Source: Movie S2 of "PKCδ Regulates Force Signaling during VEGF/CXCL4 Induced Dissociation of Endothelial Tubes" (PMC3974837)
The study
The authors let human microvascular endothelial cells form cords on Matrigel, a model of capillaries, and test how growth factor and chemokine signals released by platelets (VEGF, CXCL4) and the kinase PKCδ act on the cords.

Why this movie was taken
It is the inhibitor-treated half of a pair. Primary adult human dermal microvascular endothelial cells formed cords on Matrigel; rottlerin (500 nM), used as a PKCδ inhibitor, was added immediately before imaging. Movie S1 is the group without rottlerin. The caption says quiescent (low-serum) medium; the main text says the cords were also induced to dissociate, so whether VEGF/CXCL4 was present is unsure. Single panel: phase contrast (grey) merged with red fluorescence from Cell Tracker Orange, a dye added just before imaging that labels cells. 10× objective, one frame per 30 min for 7 h (15 frames). Scale bar 50 µm. The white arrow and its text were added by the authors.

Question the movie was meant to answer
How do the cords and the cells in them behave over 7 h with rottlerin, in position, shape and movement?

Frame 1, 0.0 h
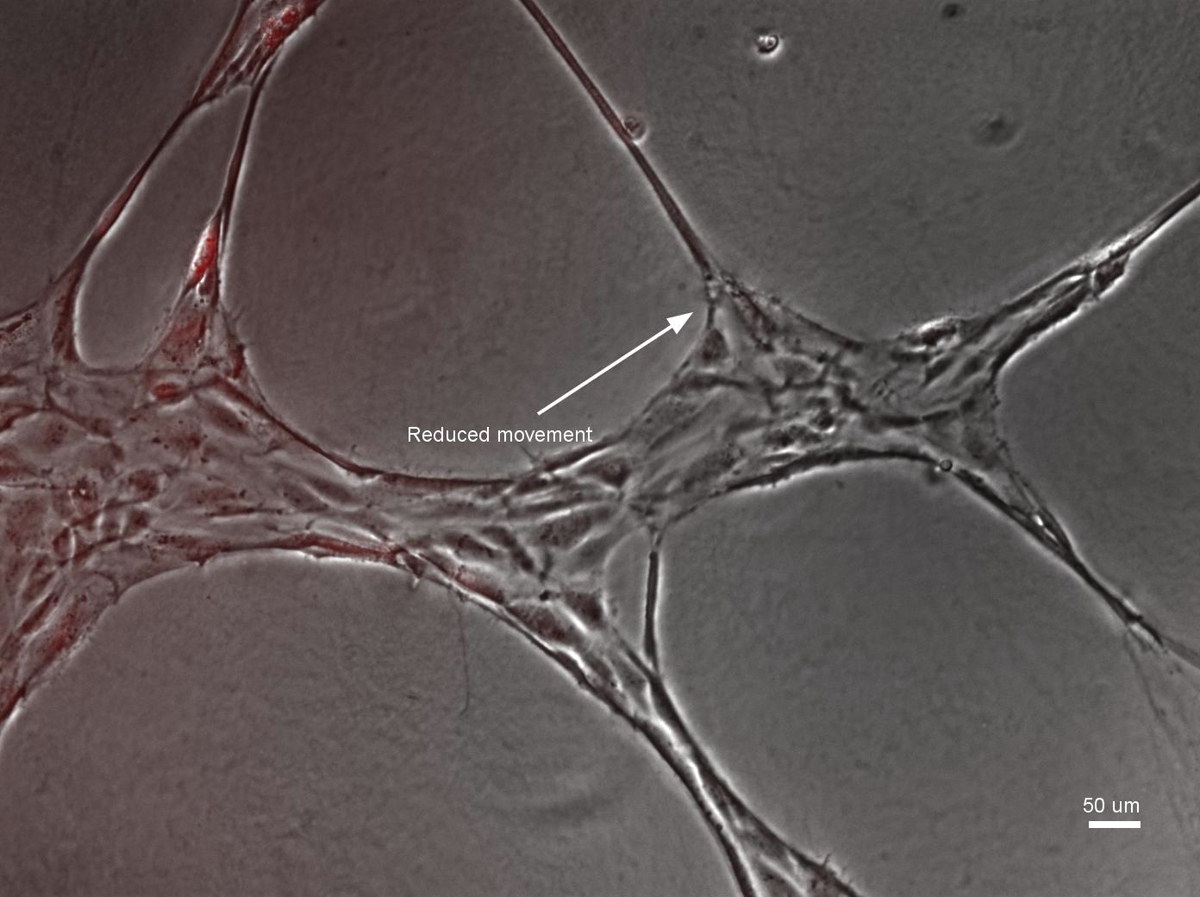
Human dermal microvascular endothelial cells have assembled a capillary-like network on Matrigel, with broad multicellular junctions linked by cords, some only about one cell wide. Such networks generally form as cells adhere through integrins, pull on the soft matrix with actomyosin, elongate toward neighbours and hold together through cadherin junctions. Their shape therefore reflects a balance between contraction, cell-cell adhesion and anchorage. VEGF and CXCL4 from platelets can shift that balance, and PKCδ is a candidate relay to the contractile machinery. Rottlerin has just been added to test this, though it is not very selective and can also uncouple mitochondria, so any effect need not come from PKCδ alone.

At this point the network is intact and probably under tension: the thin cords run straight, and the junction edges curve smoothly inward between their anchoring branches. Cells in the junctions are spread and packed side by side, while those in the cords are stretched lengthwise. Short spikes along some margins are probably filopodia or retraction fibres. Cell Tracker stands out in a few cells, including a spindle-shaped one at a cord base, which can serve as position markers; its uneven signal says nothing about PKCδ activity. The authors' "reduced movement" label cannot be judged from one frame.

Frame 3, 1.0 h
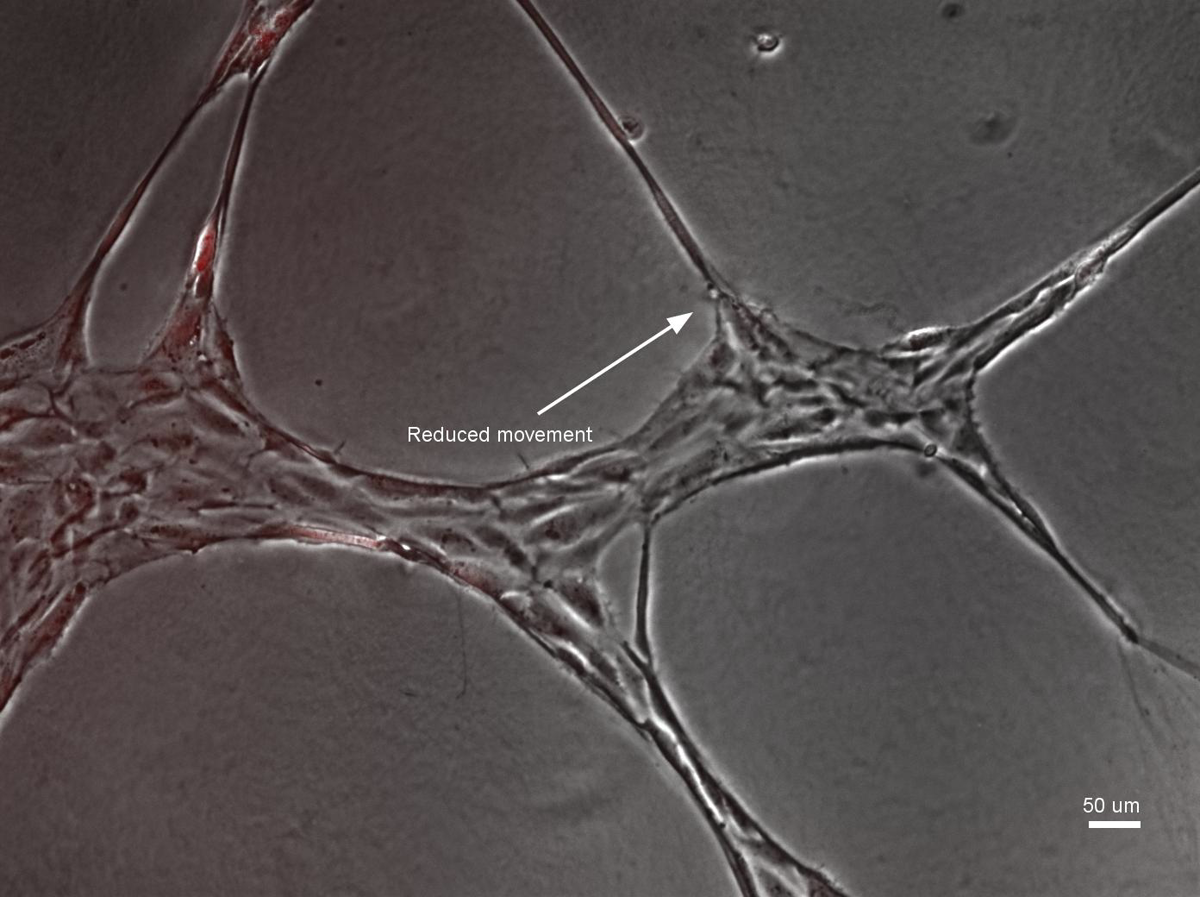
The network is still shortening and compacting in the first hour after rottlerin, so the cells have not lost their ability to pull, and they pull the matrix with them. The junction nearest the arrow shows it best: its outer free edge retreats toward the network centre by roughly 20 µm, and a small round body on its lower margin follows by about 12 µm. The cells in its outer branches are drawn in too, and the branch heading down and outward tightens into a slimmer strand. Its far end stays attached but is not fixed: it moves inward by about 24 µm, and specks in the creased gel just beyond it move about 16 µm the same way. Most of that shift is therefore the soft gel yielding, and the rest is the end of the branch drawing in. This coordinated inward movement of cells and matrix, without detachment, fits actomyosin tension passed through intact cell-cell junctions and matrix adhesions better than individual migration.

Other parts hold steadier. The thin cord at the arrow stays attached and moves only slightly, and the Cell Tracker-bright spindle cell barely shifts. Rottlerin may not yet be fully effective, or this contraction may not need PKCδ; "reduced" can only be judged against the movie without rottlerin.

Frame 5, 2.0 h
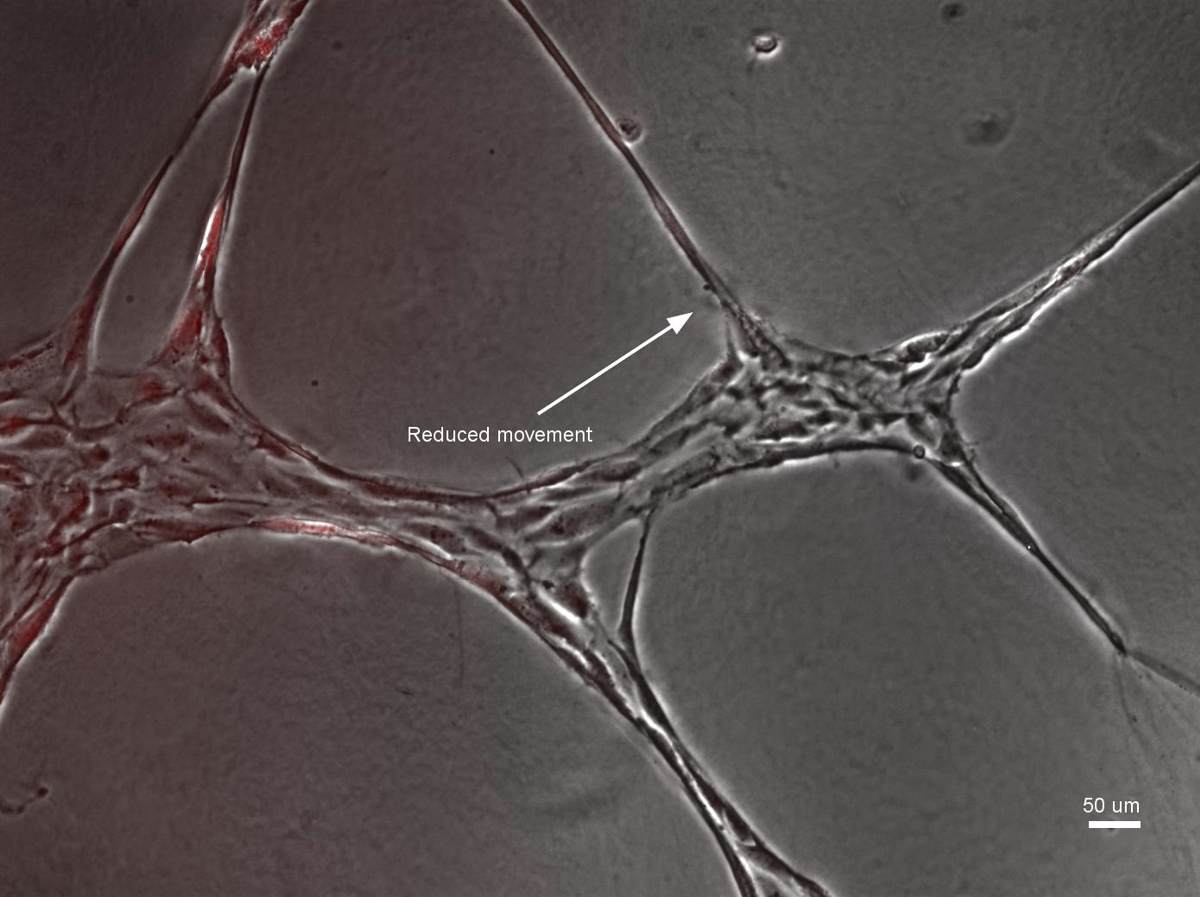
The cords keep contracting in the second hour at about the same pace, so rottlerin has not yet stopped the network from generating and passing on tension. The outer free edge of the junction near the arrow retreats roughly another 20 µm, its marginal round body follows by about 10 µm, and its cells pack closer. Short spikes on the receding edge fit retraction fibres left where membrane lets go of the matrix.

The branch's far attachment moves in by another 12 µm or so, and the gel specks just beyond it move about as far. The anchor is thus still gripping and towing deformed gel rather than slipping over it. The main bridge narrows by roughly 14 µm, and the short side cord tilts as its lower foot moves, so tension is being redistributed without any visible break.

At the arrow, the cord's foot slims as its webbed corner draws into the junction, yet the cord holds. The Cell Tracker-bright spindle cell, nearly still before, mainly lengthens: its leading end advances about 20-25 µm along the cord while its rear moves much less. It may be crawling or being stretched by its neighbours; cell motility is therefore not abolished if it is crawling.

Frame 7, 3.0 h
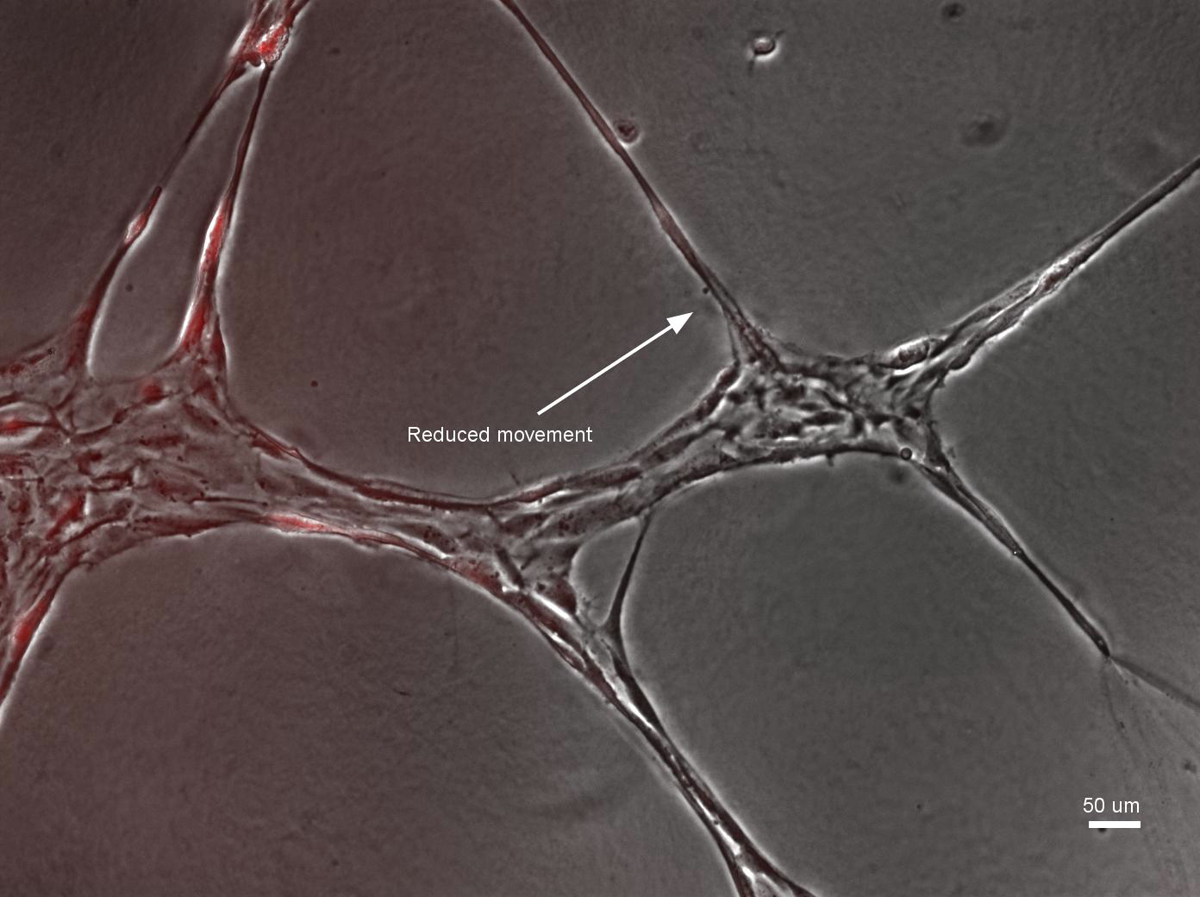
The endothelial network keeps shortening at roughly its earlier pace three hours into rottlerin, so no new slowdown appears. The outer edge of the junction near the arrow retreats about another 20 µm, its marginal round body follows by about 15 µm, and the branch's far attachment comes inward by about 17 µm while still connected. Specks in the gel beyond that attachment move about 13 µm, so most of the shift is again matrix being dragged along. The branch end now also begins to pull clear of them, with a bright taut strand left between. The branch is therefore being towed as a unit, with its matrix yielding before its cell-cell contacts do.

Cell rearrangement also continues in the paired cords by the larger junction. Where the two cords meet, labelled cells have drawn up into a mass with a knobbly, refractile surface by 2.5 h, an early sign that some cells are losing their spread shape. The Cell Tracker-labelled cells at one cord base draw in their webbed corner and line up along the cord. In the neighbouring cord, a labelled swelling with refractile edges appears between 2.5 and 3.0 h, and the strand beyond it is very thin. It may be a cell body moving along the cord or one rounding up as it loses adhesion; the connection there could be weakening, but a break is not clear.

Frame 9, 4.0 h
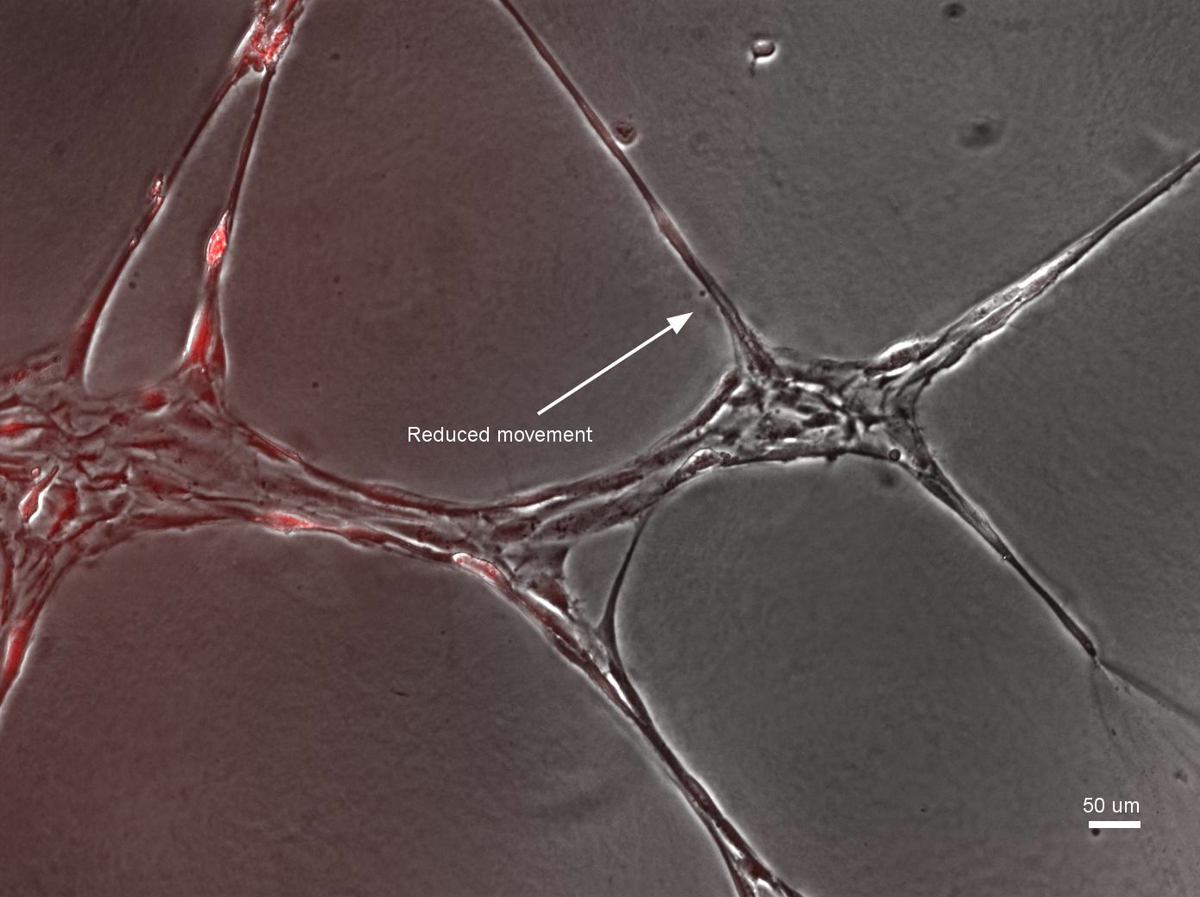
Several individual cells abruptly lose their spread shape while the network around them keeps shortening. By 3.5 h, the upper Cell Tracker-labelled cell in one of the paired cords has contracted into a compact body with a blebbed surface. Similar beaded surfaces appear on a cell in the large junction and on two along the lower margin of the bridge. By 4.0 h all four are smoother but still compact, and the cord cell has become a short spindle. Blebs generally form where actomyosin pressure pushes membrane off the cortex, and apoptotic contraction and blebbing depend on caspase-cleaved ROCK1 (PMC8087448), so this could be early apoptosis or a transient contractile episode. Rottlerin need not be the cause: in the companion movie without it, cells bleb and round up too, in larger numbers and by 3 h. Dye brightening probably reflects condensation of the cell body, on top of a general rise in Cell Tracker background.

The cords hold despite this. The neighbouring cord remains continuous, although its swelling has become a small beaded body on its side. The junction near the arrow retreats about 15 µm and its branch anchor about 12 µm, at most slightly slower than before, while the arrowed cord barely moves.

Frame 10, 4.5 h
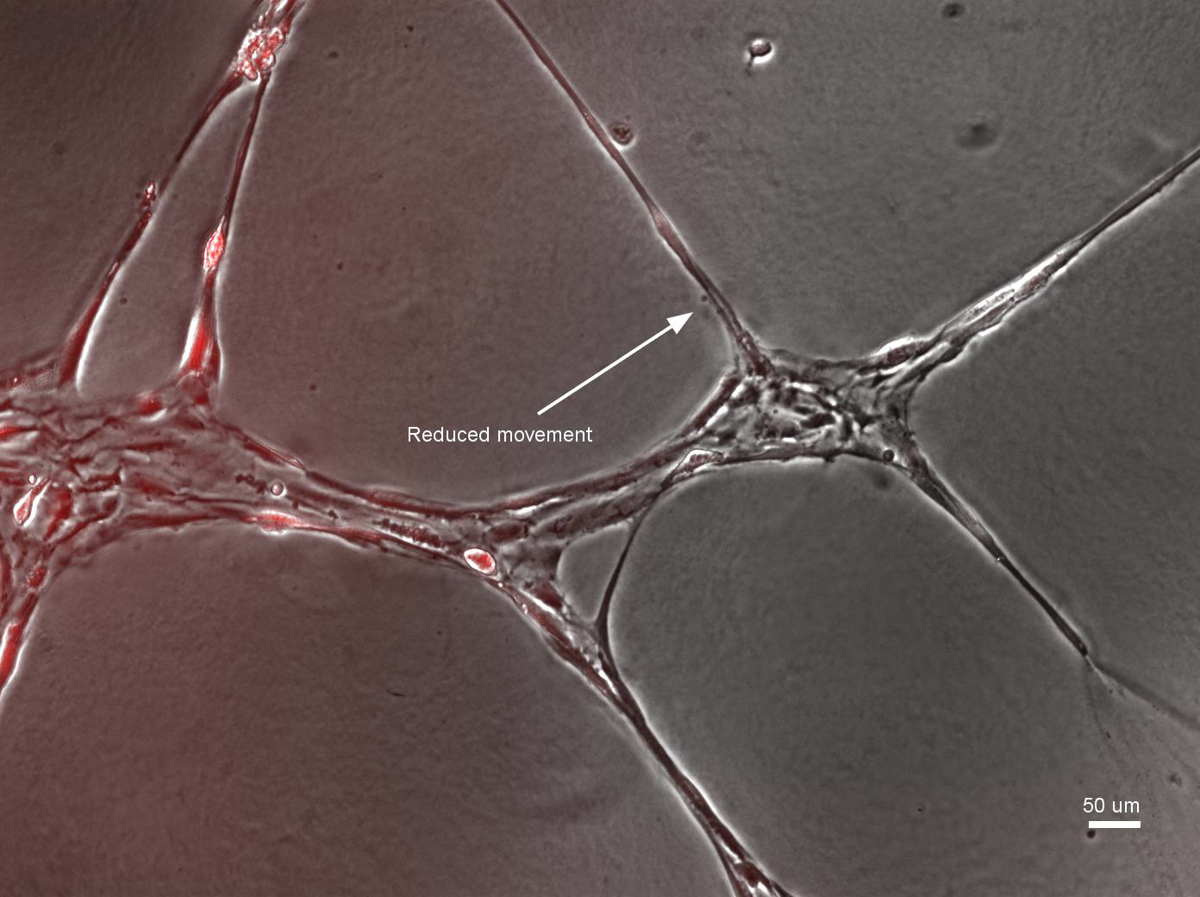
Individual cells are now losing their spread shape at more sites, while the network still holds as a connected, tensioned sheet. One compact Cell Tracker-labelled cell on the bridge's lower margin rounds into a bright, refractile oval, suggesting that it has given up much of its adhesion. Rows of dark beads appear along the bridge with a small round vesicle beside one, the labelled cells where the paired cords meet become more lobed, and the compact cord cell turns rough again. Blebbing that recurs and spreads, with one cell rounding up, makes a single brief contraction less likely than I suggested at 4.0 h and favours apoptosis. Without a death marker, repeated cortical contraction or mitotic rounding of that oval cell cannot be excluded.

The neighbours remain continuous around these cells, so their loss of shape has not broken a cord. The junction near the arrow retreats only about 5-10 µm after allowing for slight field drift, and the arrowed cord barely moves relative to its surroundings. Contraction continues, perhaps slightly slower.

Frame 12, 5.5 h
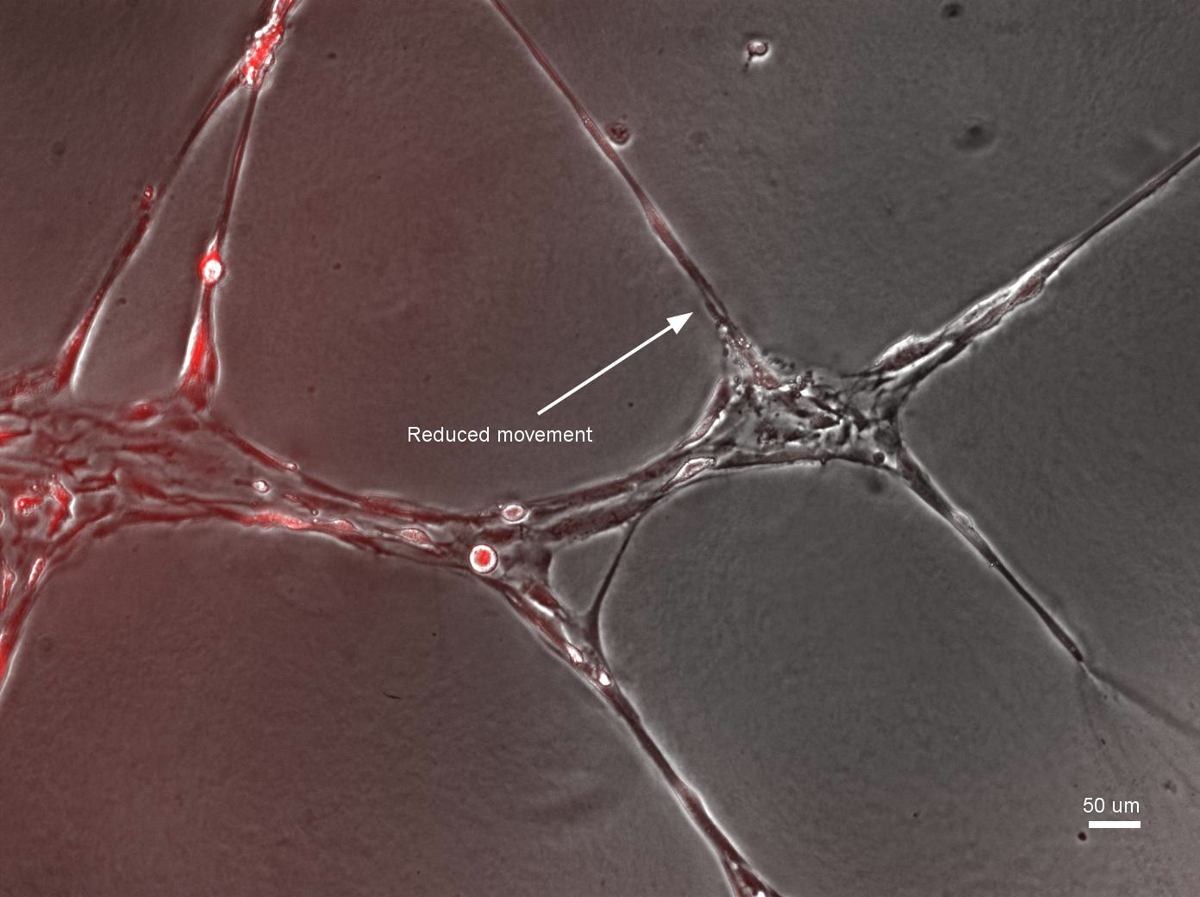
Cells keep collapsing one after another, and this now reaches the foot of the arrowed cord. A cell on the junction margin just below it is beaded at 5.0 h; by 5.5 h the cord base and the adjoining margin break into beads as well, and the smooth taut edge becomes ragged. The cord remains attached, so neighbouring or underlying cells probably still carry the load.

Elsewhere a common sequence is emerging. A cell on the bridge's upper margin and another where the lower branches meet are beaded at 5.0 h and compact by 5.5 h, while the Cell Tracker-labelled oval on the bridge and the compact cell in the paired cord become refractile spheres. Surface blebbing, shrinkage and loss of spreading at so many sites favour apoptosis over mitotic rounding, though no division or death marker is shown. The companion movie without rottlerin shows the same blebbing and rounding, starting earlier, so the collapse does not require rottlerin; shared culture stress is a likelier trigger.

The junction's outer edge retreats only about 10 µm and its branch anchor about 5 µm, roughly half the early rate or less. Contraction is thus weakening, perhaps because fewer cells pull or because compaction is nearing a mechanical limit.

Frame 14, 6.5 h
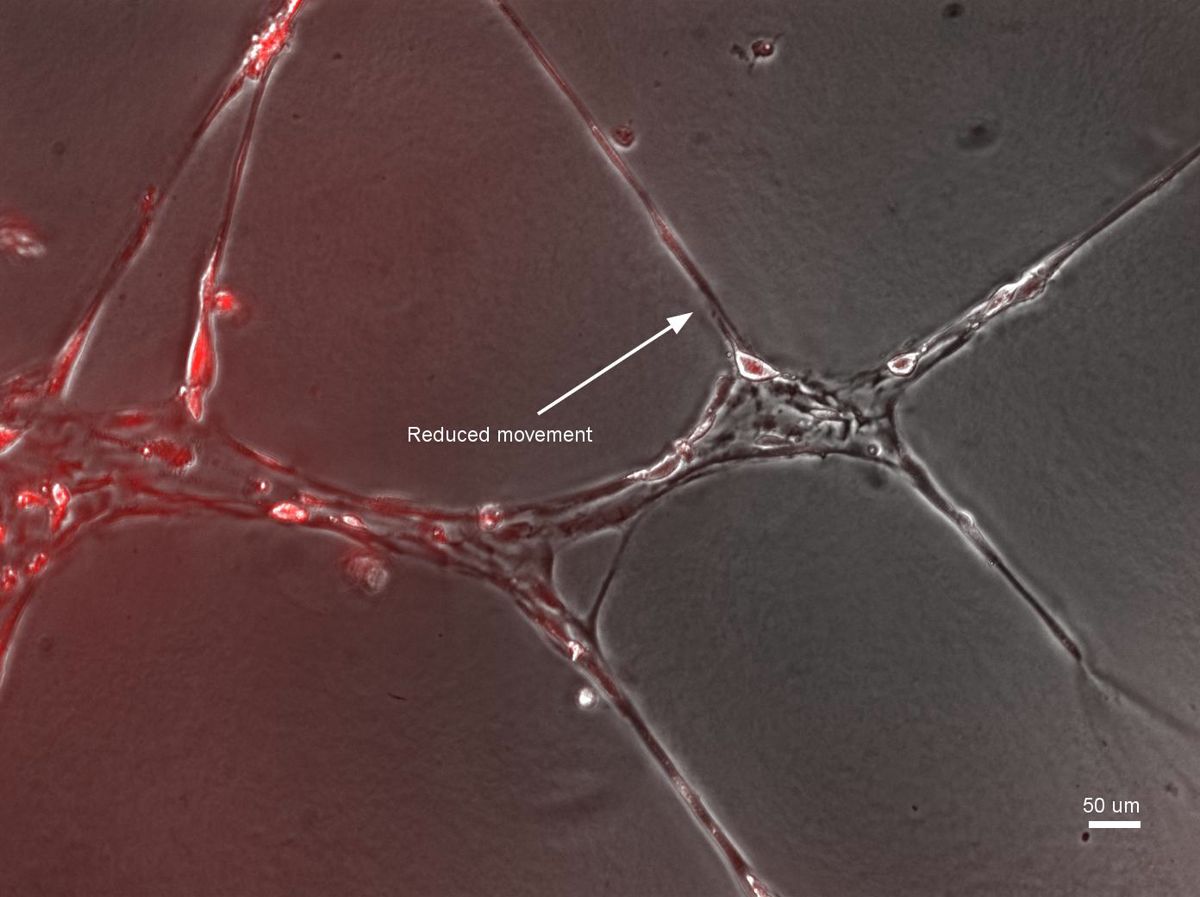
Some of the collapsed endothelial cells now appear to be leaving the network, which survives their loss. By 6.0 h the Cell Tracker-labelled spheres in the paired cord and on the bridge are gone from their places. A blebbed, out-of-focus labelled body lies beside the paired cord, and by 6.5 h others sit just outside the bridge and lower branch. With 30 min gaps their origin is inferred, but rounding, release and no visible daughter cells favour apoptosis or anoikis-like detachment over mitosis.

Collapse also keeps starting at new sites: a spread bridge cell is beaded at 6.0 h and a compact spindle by 6.5 h, and the beaded foot of the arrowed cord resolves into a compact, smooth-edged cell. The paired cord stays continuous where its sphere was, so remaining neighbours probably carry the tension.

The junction and its branch anchor move inward only about 5-10 µm, and the arrowed cord barely shifts, so contraction remains slow.

